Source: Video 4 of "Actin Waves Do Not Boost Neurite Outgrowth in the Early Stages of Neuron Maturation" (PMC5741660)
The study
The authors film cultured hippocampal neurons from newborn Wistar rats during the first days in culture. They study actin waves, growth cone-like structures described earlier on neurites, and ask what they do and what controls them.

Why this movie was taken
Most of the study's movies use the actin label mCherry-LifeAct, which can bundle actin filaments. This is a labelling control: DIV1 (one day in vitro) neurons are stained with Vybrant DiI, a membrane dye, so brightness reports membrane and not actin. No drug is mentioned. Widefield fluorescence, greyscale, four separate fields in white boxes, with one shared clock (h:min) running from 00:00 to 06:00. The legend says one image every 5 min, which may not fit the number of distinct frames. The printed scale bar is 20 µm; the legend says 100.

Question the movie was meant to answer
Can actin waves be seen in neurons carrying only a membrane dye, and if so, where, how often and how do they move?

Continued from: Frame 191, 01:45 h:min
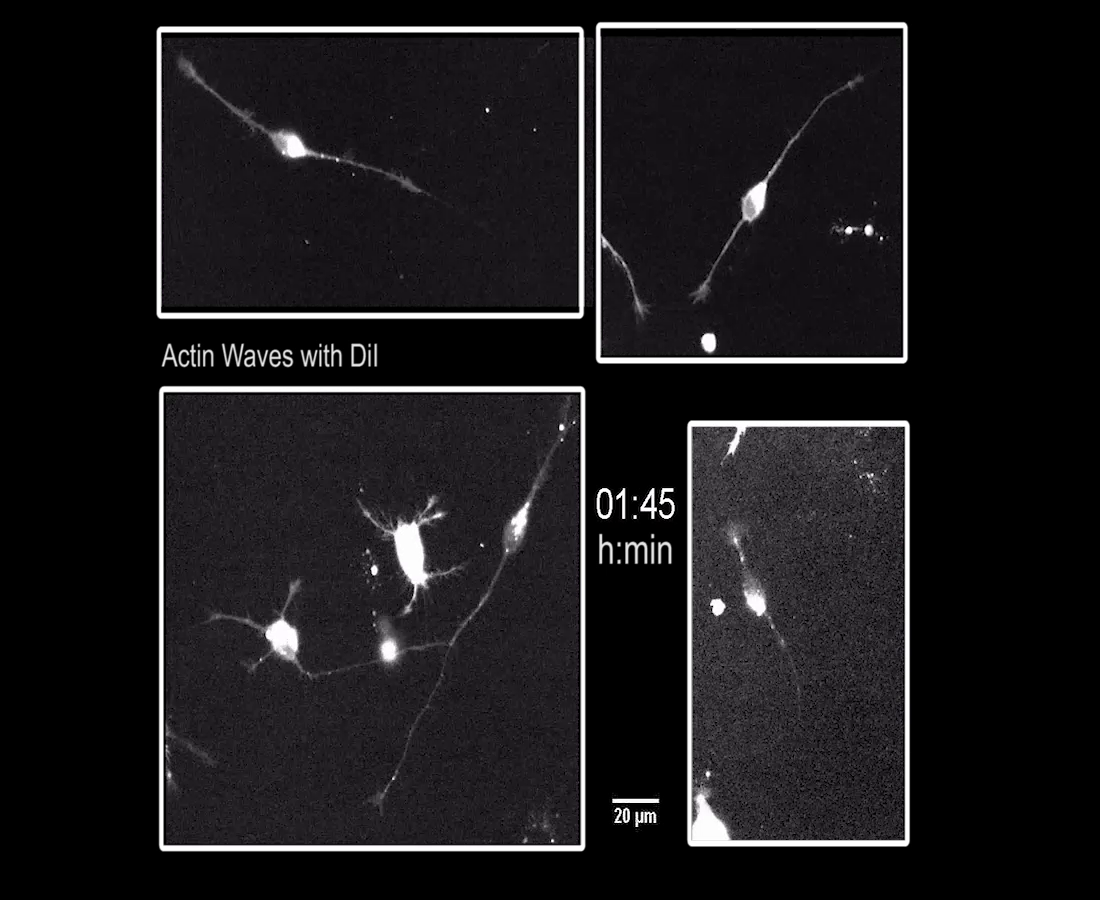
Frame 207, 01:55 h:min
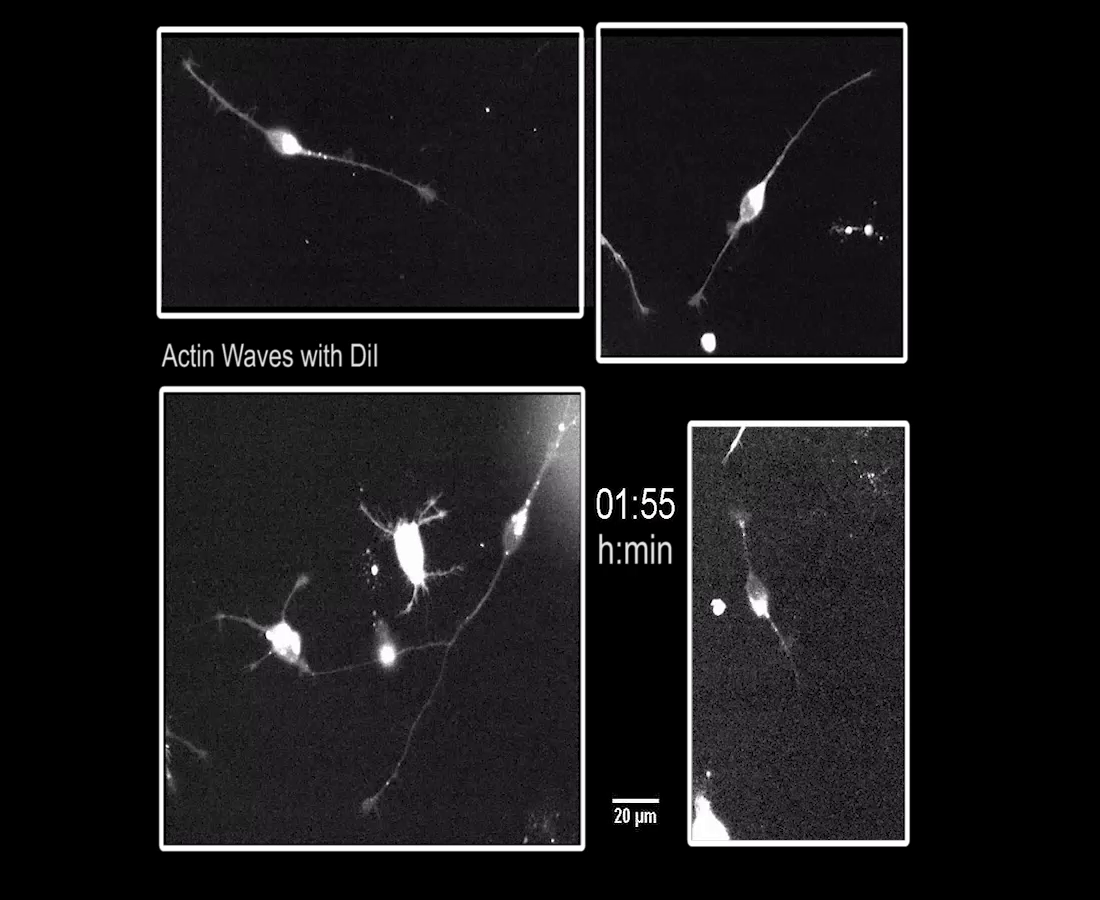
Waves that reached tips are still feeding slow advance, and new ones are opening near somata. In the upper left neuron, the long neurite's merged end gathered into a rounded growth cone and advanced about 8 µm. The failure to lengthen noted at 01:45 was therefore only temporary. On its other neurite, the fringes that opened near the soma moved about 15 µm outward, probably another wave, while the growth cone ahead narrowed.

In the upper right neuron, a small veil appeared by 01:55 at the base of the short neurite, probably a new wave, although only later travel can prove it. Its long neurite gained about 6 µm while the fan collapsed to a thin point, so extension can continue without a broad lamellipodium, presumably on microtubules already in the shaft.

The lower right neuron's wave moved another 5 µm or so, stretching a thin shaft behind it. On its opposite neurite, fringes opened partway along as the faint tip seemed to withdraw. The lower left descending tip regained a growth cone and advanced about 6 µm.

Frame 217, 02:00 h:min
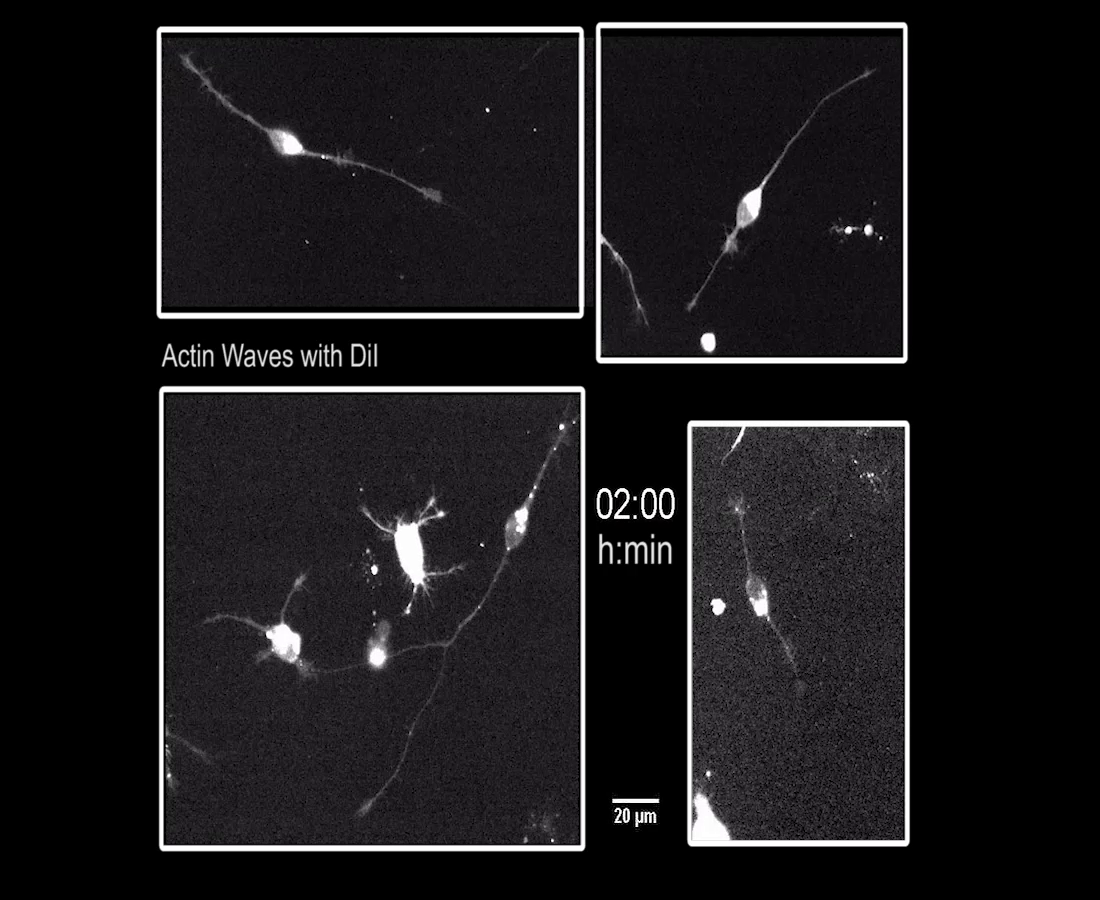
The suspected wave on the upper right neuron's short neurite is now confirmed. The small veil beside the soma has opened into a spiky fan and moved about 6 µm outward, roughly 1.3 µm/min. The soma shifted about 3 µm the same way, so the fan gained only about half that distance on the cell body; perhaps its adhesions pull the soma along. Ahead of it, the growth cone narrowed while its tip advanced slightly, so this tip has not yet withdrawn to meet the wave.

The lower right neuron's upper wave advanced another 5 µm or so. On its opposite neurite, the faint end has swollen into a small growth cone, so the withdrawal suggested at 01:55 looks doubtful.

Spikes multiplied on the upper left neuron's long neurite and at the base of the lower left neuron's long process. Both may be new waves, but neither has yet travelled clearly. The lower left descending cone narrowed as its tip crept forward, again separating extension from cone breadth.

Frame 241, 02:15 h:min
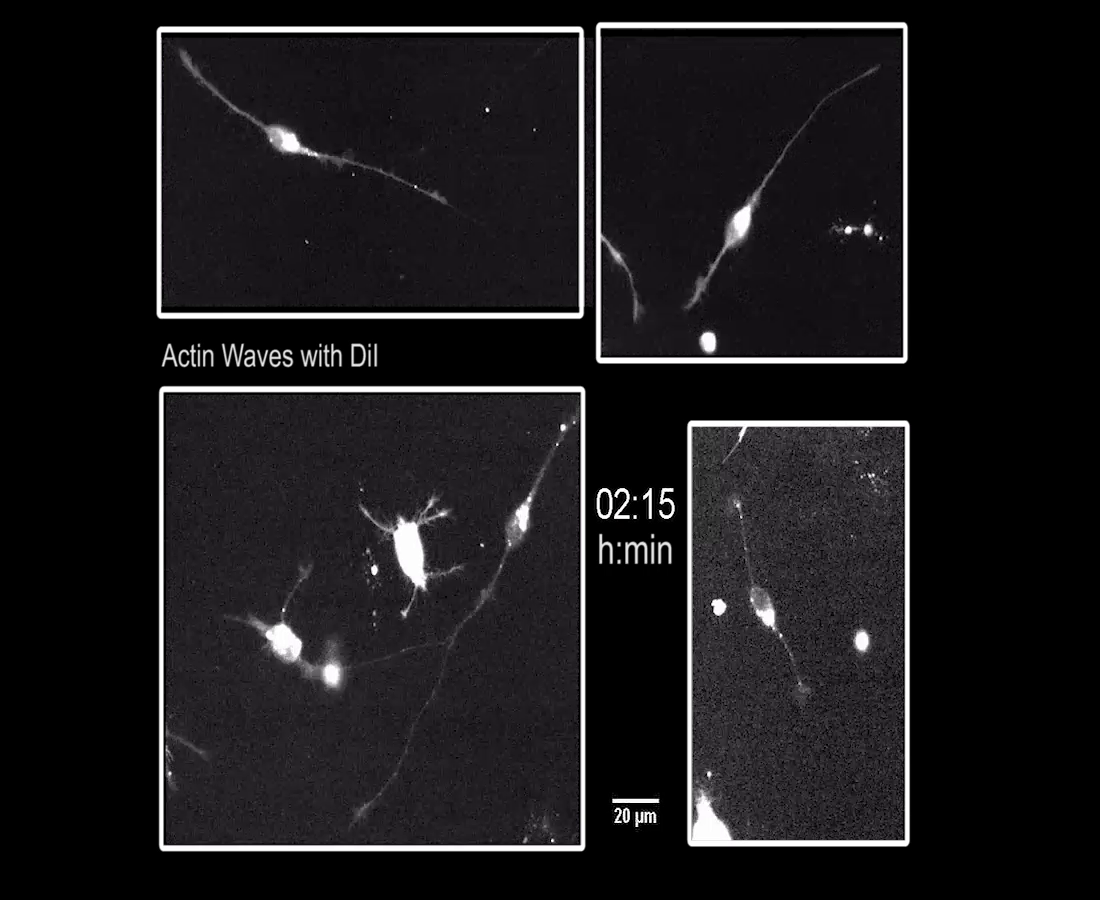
The upper right neuron's wave has nearly reached the tip of its short neurite. The fan travelled about 24 µm from beside the soma, roughly 1.6 µm/min, while the tip barely moved, so a wave need not meet a retracting tip. The soma followed by about 9 µm, again suggesting traction. The long neurite has thickened at its base, perhaps starting another wave, as its thin tip crept forward.

A new wave left the soma of the lower left field's crossing neuron, down its descending neurite. Its widening, visible by 02:05, moved about 11 µm outward by 02:15, while the distant tip gained about 4 µm. On the left neuron, one process broadened beside the soma as its tip withdrew about 8 µm, possibly a new wave under shared tension. The bright body followed the opposite process steadily toward its soma, so free drift now looks less likely than attachment; it obscures any wave there.

The upper left neuron's spikes on the long neurite moved about 20 µm outward by 02:10, roughly 2 µm/min, and then flattened well short of the tip. This candidate therefore travelled like a wave but died on the way.

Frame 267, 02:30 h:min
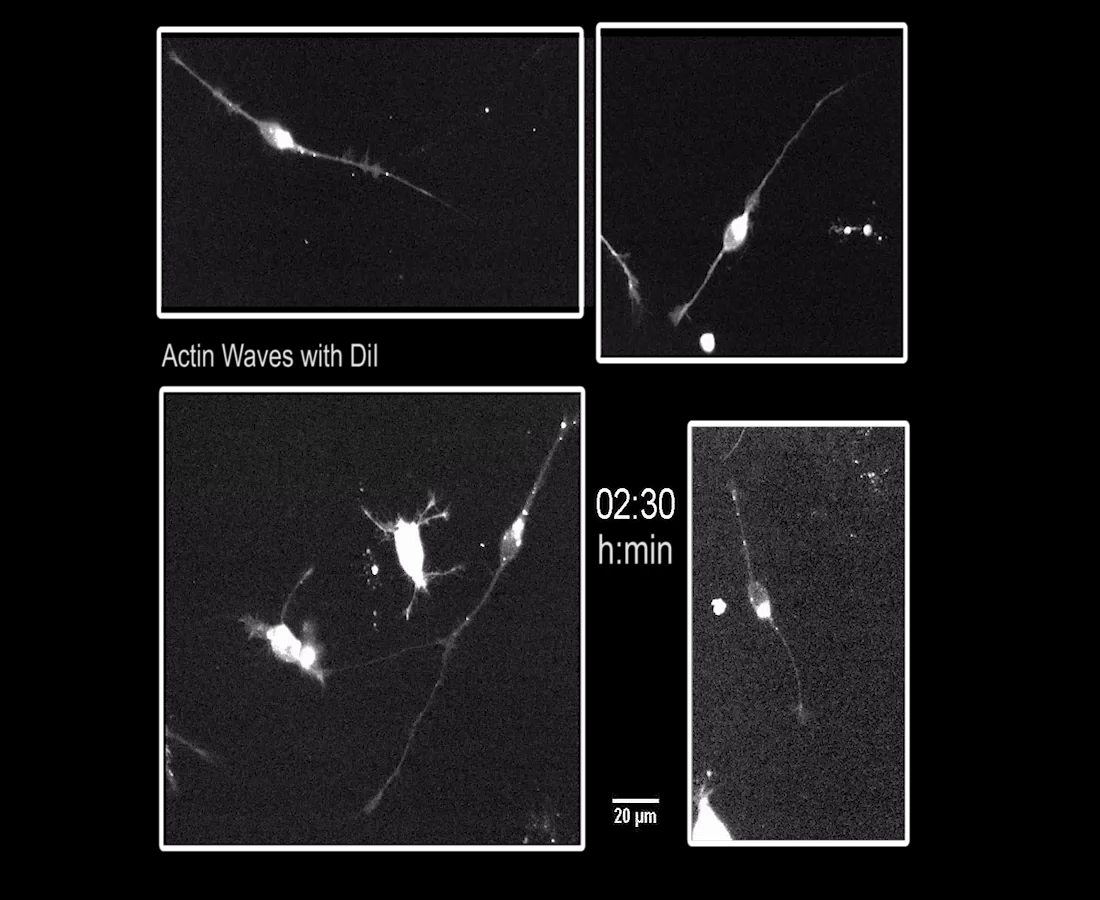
Several neurons now pair an outgoing wave with tip withdrawal. The lower left crossing neuron's wave ran about 26 µm down its descending neurite (1.7 µm/min), while the distant tip drew back about 6 µm and the soma followed the wave by about 7 µm. Traction at the wave, with actomyosin tension along the shaft, could explain both. In the same field, the left neuron's process lost its thin tip, and the broadening beside the soma now ends it as a spiky fan. Fringes also emerged past the bright body, possibly a new wave.

On the upper left neuron's long neurite, fresh spikes near the base at 02:15 gathered into a widening and moved about 15 µm outward, probably a second wave behind the one that faded; the growth cone ahead thinned meanwhile. Spikes on the opposite neurite are only a candidate.

In the upper right neuron, the short neurite's wave merged with its tip, which then gained about 7 µm. The long tip withdrew about 16 µm, but the swelling at its base has not clearly travelled. The lower right neuron lengthened both neurites by about 8–10 µm, so growth on one side need not cost the other.

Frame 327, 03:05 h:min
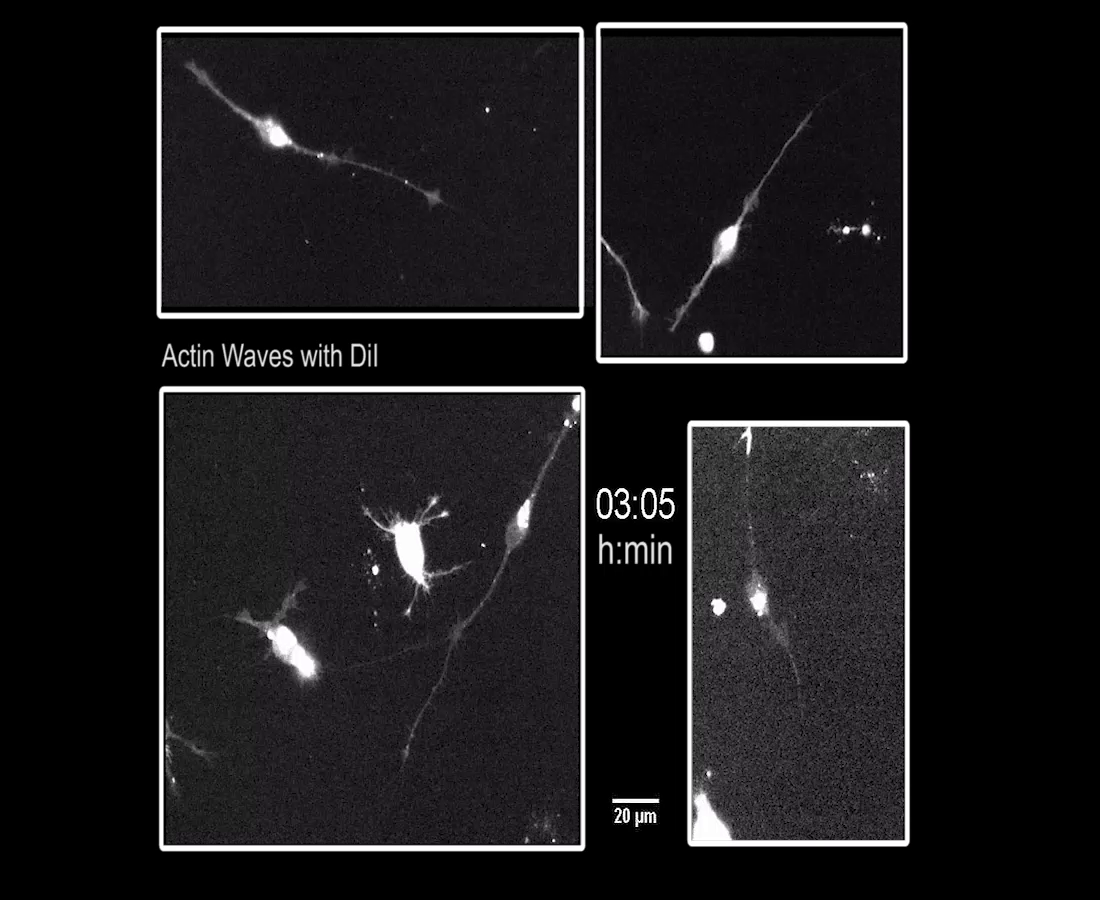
Waves are now meeting withdrawing tips and rebuilding them. In the lower left field, the crossing neuron's earlier wave passed the crossing and ran about 47 µm further (1.6 µm/min) while the distant tip withdrew about 24 µm, and the two met by 03:00. Tension along the shaft could pull the tip in as the wave comes. Behind it, another wave left the soma around 02:40–02:45 and covered about 20 µm to the crossing at roughly 1 µm/min. The left neuron's fringes past the bright body faded without sustained travel.

In the upper left neuron, the long neurite's wave moved about 29 µm outward, slowing after 02:40, and became a compact fan at the neurite's end; new fringes opened near the soma by 03:05. On the opposite neurite, last note's candidate looks like a real wave: the tip drew back to meet it by about 02:40, then the broadened cone advanced about 7 µm.

In the upper right neuron, a widening left the thickened base of the long neurite by 02:45 and moved about 20 µm outward to meet the retracting end by about 03:00. A swelling stayed behind at the base as the soma moved away. Fringes also moved about 12 µm down the short neurite, probably a wave.

The lower right neuron extended upward to meet or overlap an entering process, while a broad veil opened below its soma and the lower growth cone collapsed.

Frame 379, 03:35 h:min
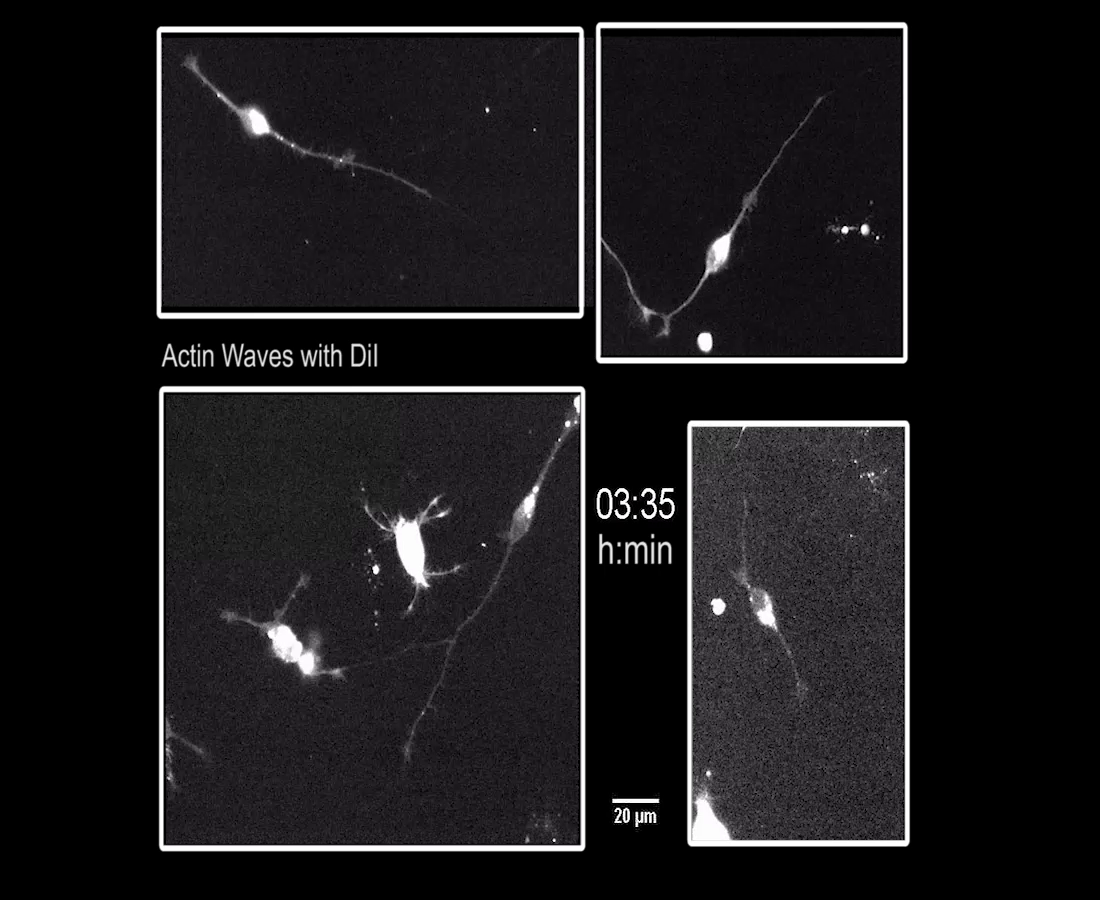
Waves are now reaching tips in three fields. In the lower right neuron, the veil below the soma ran down the thin neurite, met its end by about 03:20, and the rebuilt growth cone then advanced about 8 µm. A fringed widening opened on the opposite side as that neurite parted from the entering process, so the earlier contact did not hold.

The lower left crossing neuron's wave passed the crossing and ran about 50 µm down at roughly 1.7 µm/min, reaching the tip by about 03:35. The tip held still throughout, so withdrawal is not needed for a wave to arrive. The left neuron opened a fan at the base of its thin process by 03:25, probably a new wave.

In the upper left neuron, the fringes near the soma became a widening that travelled about 35 µm (1.4 µm/min) to the thinning, withdrawing tip by 03:30. A fresh fringe then left the soma. A small tuft beside the shaft has not moved on the substrate as waves pass and the soma shifts (about 9 µm in this interval), so adhesion may hold a membrane remnant there.

The upper right swelling likewise stayed put, while the end reached by the long neurite's wave gained about 12 µm and the short neurite touched or overlapped its neighbour.

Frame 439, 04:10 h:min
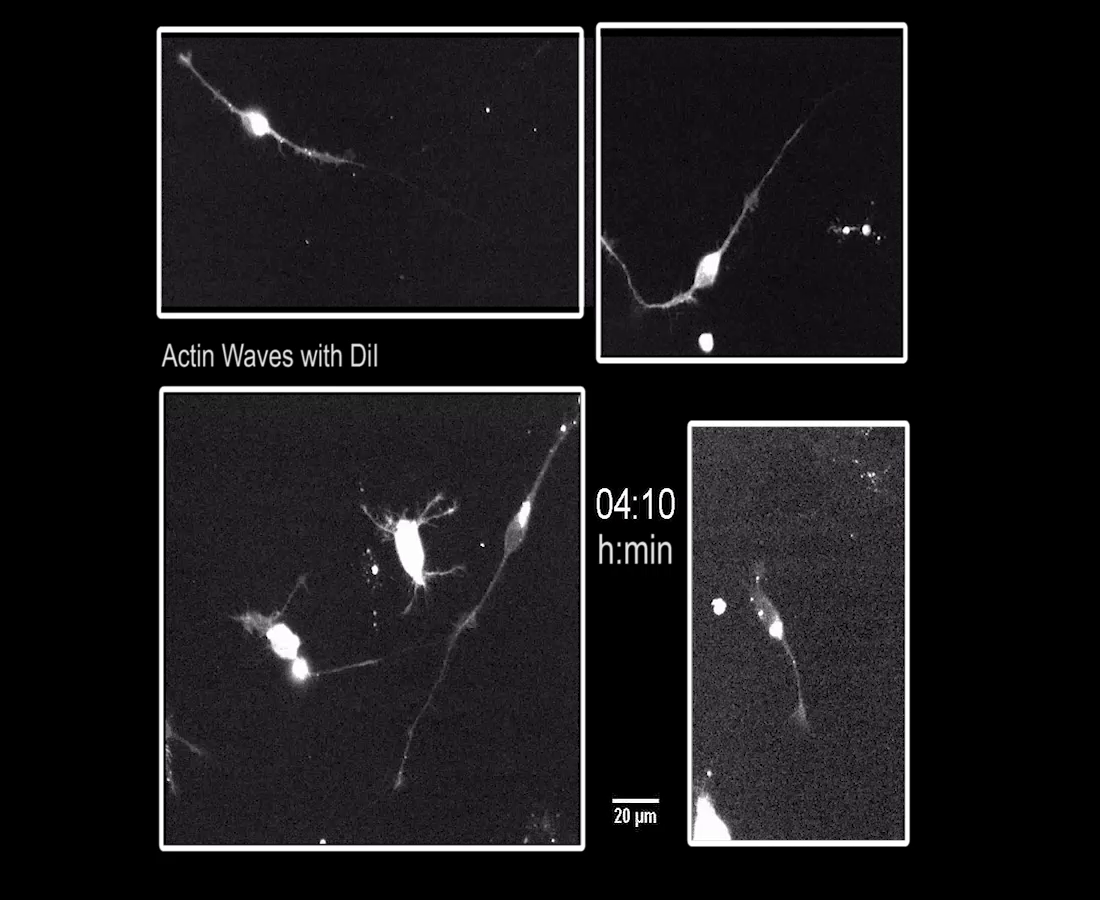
Waves keep leaving somata, and their fates now differ between neurites. In the lower left field, the crossing neuron launched a fringed widening by 03:40 that ran about 40 µm down to the crossing, near 1.1 µm/min. Its distant tip meanwhile advanced about 12 µm, consistent with the earlier wave having reached it. The left neuron's suspected wave is confirmed: it moved about 17 µm, slowly (0.5 µm/min), leaving a thicker shaft and narrowing to a point.

The lower right neuron lost about 28 µm of its upper neurite within roughly 5 min, leaving the fan as its end. The opposite growth cone gained about 11 µm and its soma followed, suggesting tension released on one side favours the other.

In the upper left neuron, fringes stalled near the fixed tuft until about 03:50. A new spiky widening left the soma around 03:55 and moved about 18 µm outward (1.2 µm/min), while the long tip withdrew about 30 µm toward it. The two have nearly met.

In the upper right neuron, the fork smoothed into continuity with its neighbour and spikes appeared progressively nearer the soma, while the long neurite's end drew back about 16 µm. Adhesion to the neighbour could pull the soma, which shifted about 8 µm, although a fresh wave near the soma is equally possible.

